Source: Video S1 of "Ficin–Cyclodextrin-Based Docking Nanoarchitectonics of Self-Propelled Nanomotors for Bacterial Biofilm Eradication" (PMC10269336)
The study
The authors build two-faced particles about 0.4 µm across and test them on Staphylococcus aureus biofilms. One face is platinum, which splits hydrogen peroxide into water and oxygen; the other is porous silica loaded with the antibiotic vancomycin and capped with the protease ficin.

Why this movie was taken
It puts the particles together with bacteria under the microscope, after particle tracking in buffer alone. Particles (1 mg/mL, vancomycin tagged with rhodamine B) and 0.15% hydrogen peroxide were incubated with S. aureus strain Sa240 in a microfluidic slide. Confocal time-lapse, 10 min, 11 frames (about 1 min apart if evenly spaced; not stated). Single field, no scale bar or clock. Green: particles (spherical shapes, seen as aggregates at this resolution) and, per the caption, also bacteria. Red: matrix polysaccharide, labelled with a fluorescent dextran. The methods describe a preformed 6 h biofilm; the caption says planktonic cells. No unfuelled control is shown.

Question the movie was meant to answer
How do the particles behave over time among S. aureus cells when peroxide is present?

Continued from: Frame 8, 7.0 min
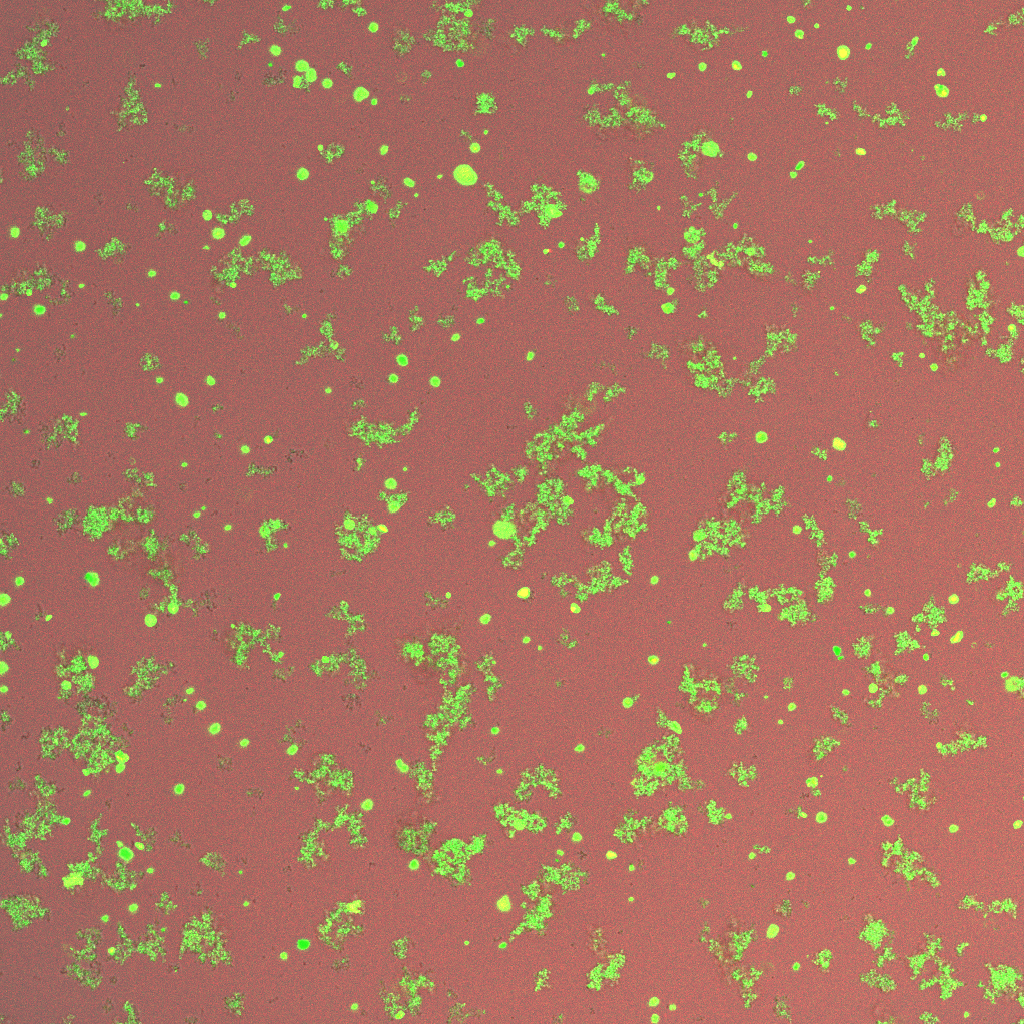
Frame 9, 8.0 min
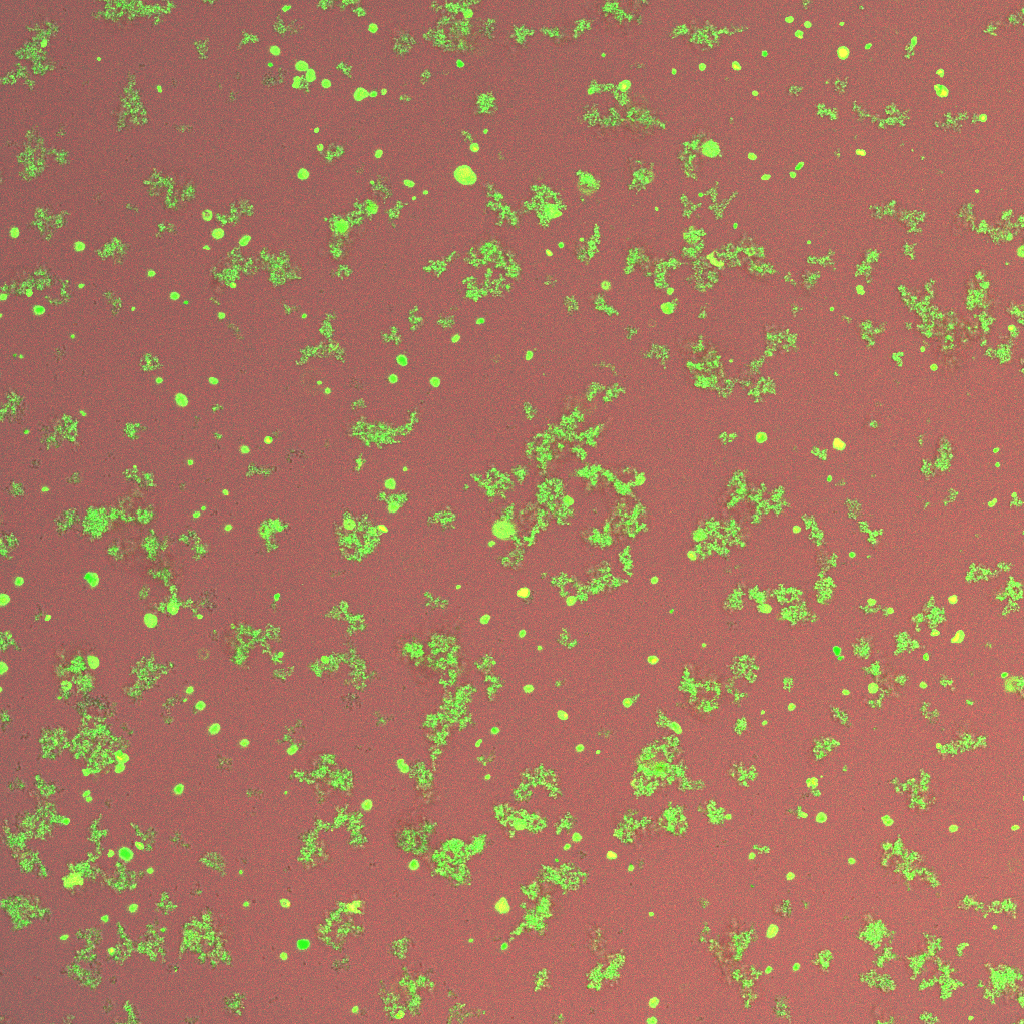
Particle aggregates are still landing among the staphylococci, on cells and bare surface alike. New bodies sit on several clumps, including one near the upper border, while a large one and several smaller ones lie in open fluid. The faint ringed body beside a clump is gone, with a small sharp spot close by that may be it after sinking. Another faint ring has appeared elsewhere, so supply from above probably continues.

After two minutes of shared but reversing drift, loose small bodies that can be tentatively matched have no common direction: neighbours appear shifted by up to about a body width different ways, while most aggregates stay put. Flow may have weakened or broken into local eddies; Brownian motion or weak peroxide-driven thrust could also scatter them. One may have moved onto a tiny clump, too little to show attraction to cells. The two bodies that reached small clumps a minute ago are still attached.

The staphylococcal clumps keep their places and overall outlines. Some patches look softer, more likely from focus or slight wobble than ficin digestion, since no cells visibly disperse.

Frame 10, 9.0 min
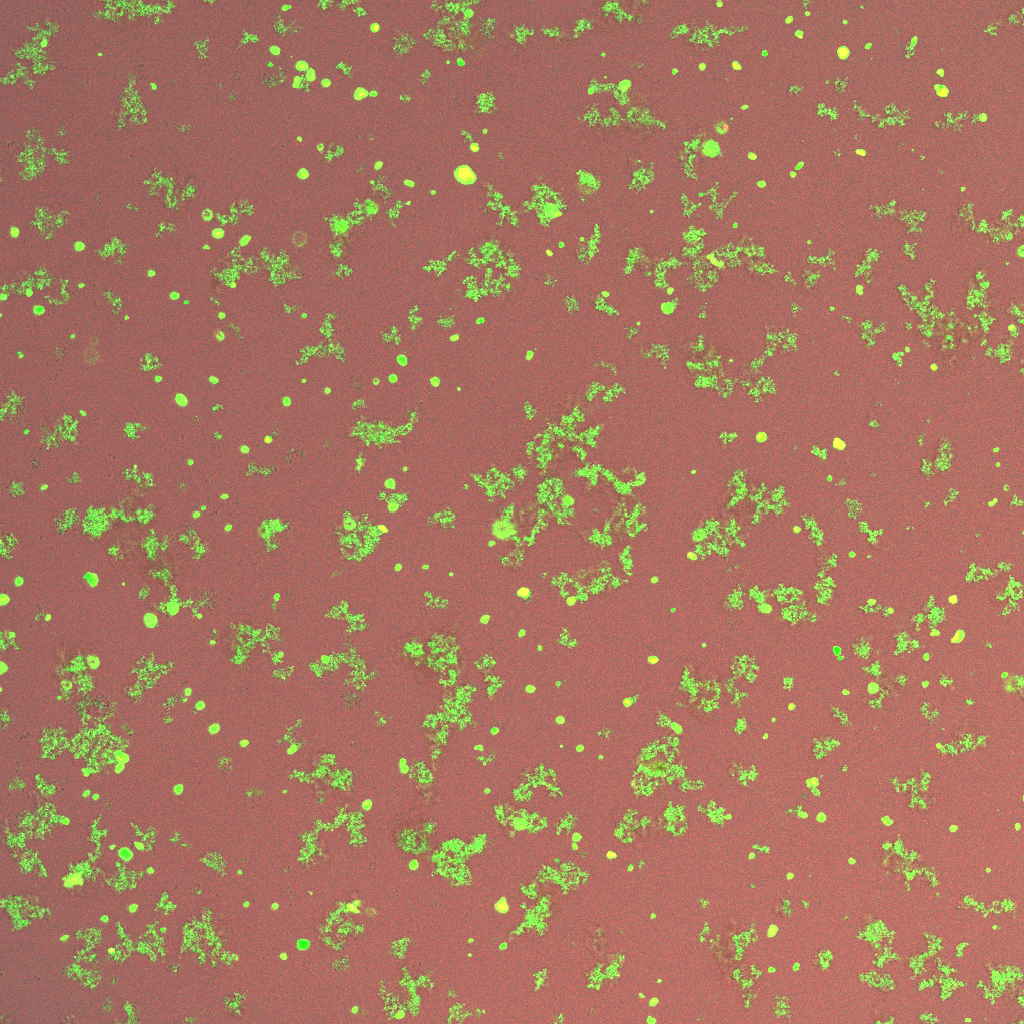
Settling still dominates: particle aggregates continue to reach the staphylococci nine minutes in, so the supply from above is not yet exhausted. Recent newcomers are mostly small, whereas many of the first to land were large, as expected when bigger aggregates sink fastest. Several hazy or ringed bodies have newly appeared, some over open surface and others beside or above clumps. The faint ring seen last minute has gone, with a small sharp spot nearby that may be the same aggregate after landing.

Most landed aggregates have not moved. Two small neighbouring bodies have probably shifted by one to a few body widths, by unequal amounts and not in parallel. Local eddies, Brownian jostling or weak peroxide-driven thrust remain possible, but sustained propulsion is not evident.

The large stationary aggregate that dimmed at 7 and 8 min has regained its dextran-channel signal, and others have brightened with it. Lost rhodamine-vancomycin should not return, so the dimming was probably a focus effect.

The staphylococcal clumps remain anchored. One central lobe looks softer, and a stationary aggregate on another clump now looks ringed; the same slight focus change is likelier than ficin digestion, since no cells visibly disperse.

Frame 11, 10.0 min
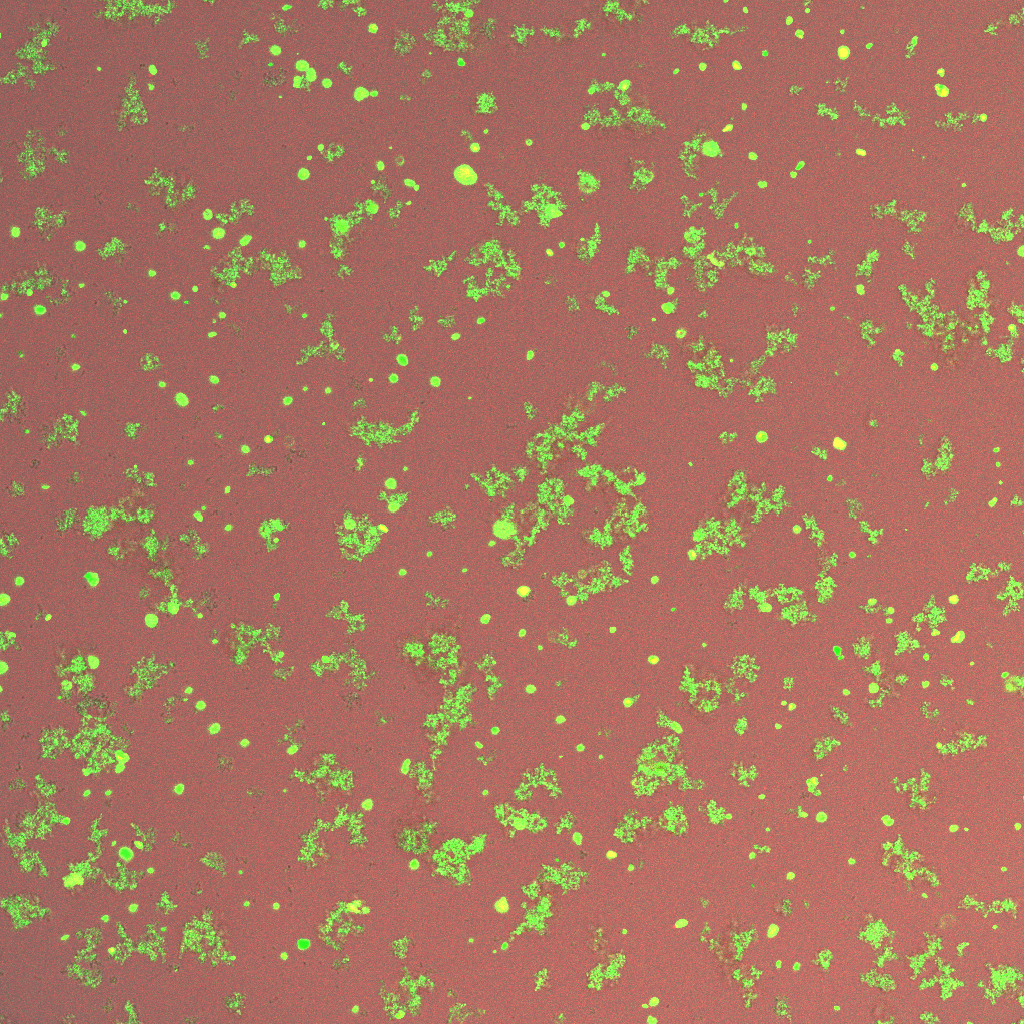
Particle aggregates are still sinking onto the staphylococci at ten minutes. A ringed body beside an upper clump is now sharp about a body width along, displaced toward its earlier dextran-channel fringe, which again suits sinking while moving between scans. A faint ring in open fluid has probably become a small sharp spot close by. New compact bodies sit on a clump edge and on bare surface, and fresh hazy ones suggest that supply from above continues.

Several stationary bodies that looked ringed last minute, including one on a central clump, are crisp again, while the large stationary aggregate has lost some dextran-channel signal once more. Both fit small focus changes rather than ficin digestion or drug release. The staphylococcal clumps remain anchored, with no visible dispersal.

Overall, bodies clear of the clumps have risen from 8 to about 200, mainly by settling, with weak flow that reversed along the way. Net gain has been slower since 6 min. Propulsion of single 0.4 µm particles could go unseen at this resolution and frame interval, and without an unfuelled control, peroxide's contribution stays unknown. Killing is not tested.

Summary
Staphylococcus aureus is non-motile, and here grainy clumps of probable cocci stay anchored for ten minutes while particle aggregates accumulate around them. Compact bodies clear of the clumps rise from 8 at 0 min to 29 at 1 min, 160 at 6 min and about 200 at 10 min. Most block transmitted light, which supports their identity as dense particles. Ringed bodies often sharpen nearly in place, and large ones are commonest among the first to land, so gravity probably delivers most of them. Loose bodies drifted mostly one way at 3-5 min, the opposite way at 6 min and back at 7 min, then lost a common direction; weak, reversing flow fits this. Most landed aggregates stayed put. A shadow at 4 min, gone by 5 min, could have been an oxygen bubble or debris.

The clumps brightened by about a third in one step at 3 min as the dextran background fell, more likely an imaging change than a bacterial response. One clump carries a flexible lobe that swung between 0 and 4 min, then stayed folded. By design, platinum splits peroxide to drive the particle, ficin digests matrix protein, and released vancomycin blocks wall synthesis. None of these steps is seen directly. No cells visibly disperse, and dextran outlines no distinct matrix.

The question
Partly answered. With peroxide present, particle aggregates accumulate among and on the staphylococci. They land on clumps, on each other and on bare surface. Newcomers clear of the clumps lie no closer to them than chance (29% within about two body widths, 37% expected), and roughly 11-15% of newcomers detected at 5-10 min lie on clumps that cover 18% of the field. Bodies are harder to detect on cells, so this shows no sign of attraction without proving avoidance. Settling plus reversing flow explains most of what is visible, and sustained propulsion is not evident. Related platinum-silica motors of about 0.1 µm reached 19 µm/s in 0.35% peroxide [PMC8719758]; frames a minute apart could not follow such motion. Peroxide's contribution remains unknown without an unfuelled control, and single particles are probably unresolved. Penetration, drug release and killing are not shown.

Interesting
1. Aggregates differ in retention: most hold their place from landing, while others shift for a few minutes before stopping, and two slid into contact with small clumps at 7 min and stayed there at 8 min. Adhesion may depend on the surface or on bacterial wall and matrix contacts. The difference is fairly clear, its cause unknown. Faster tracking on bare glass, cells and matrix-deficient mutants, under gentle flow, would test it.

2. Stationary aggregates lose and regain dextran-channel signal: a large one dimmed at 5, 7 and 8 min, recovered at 6 and 9 min, and partly dimmed again at 10 min. Reversal argues against rhodamine-vancomycin release or bleaching as the main cause; small focus changes fit better. Confidence in release is very low. Separate-channel z-stacks, a drug-free particle and vancomycin measured in the fluid would test it.

3. One clump bends without breaking: its lobe bridged to a neighbour at 0 and 3 min and was folded back at other times, while the rest kept its outline. Some cells are therefore linked into a flexible flap with few surface anchors. The swing is clear; flow as its cause is probable, and its links could be protein, polysaccharide or DNA. In other work, free ficin at 10 µg/ml took 24 h to halve staphylococcal biofilm thickness [PMC5384253], so ten minutes may be too short to see digestion. Longer imaging under controlled flow with active or inactivated ficin, with and without DNase or dispersin B, would separate these.

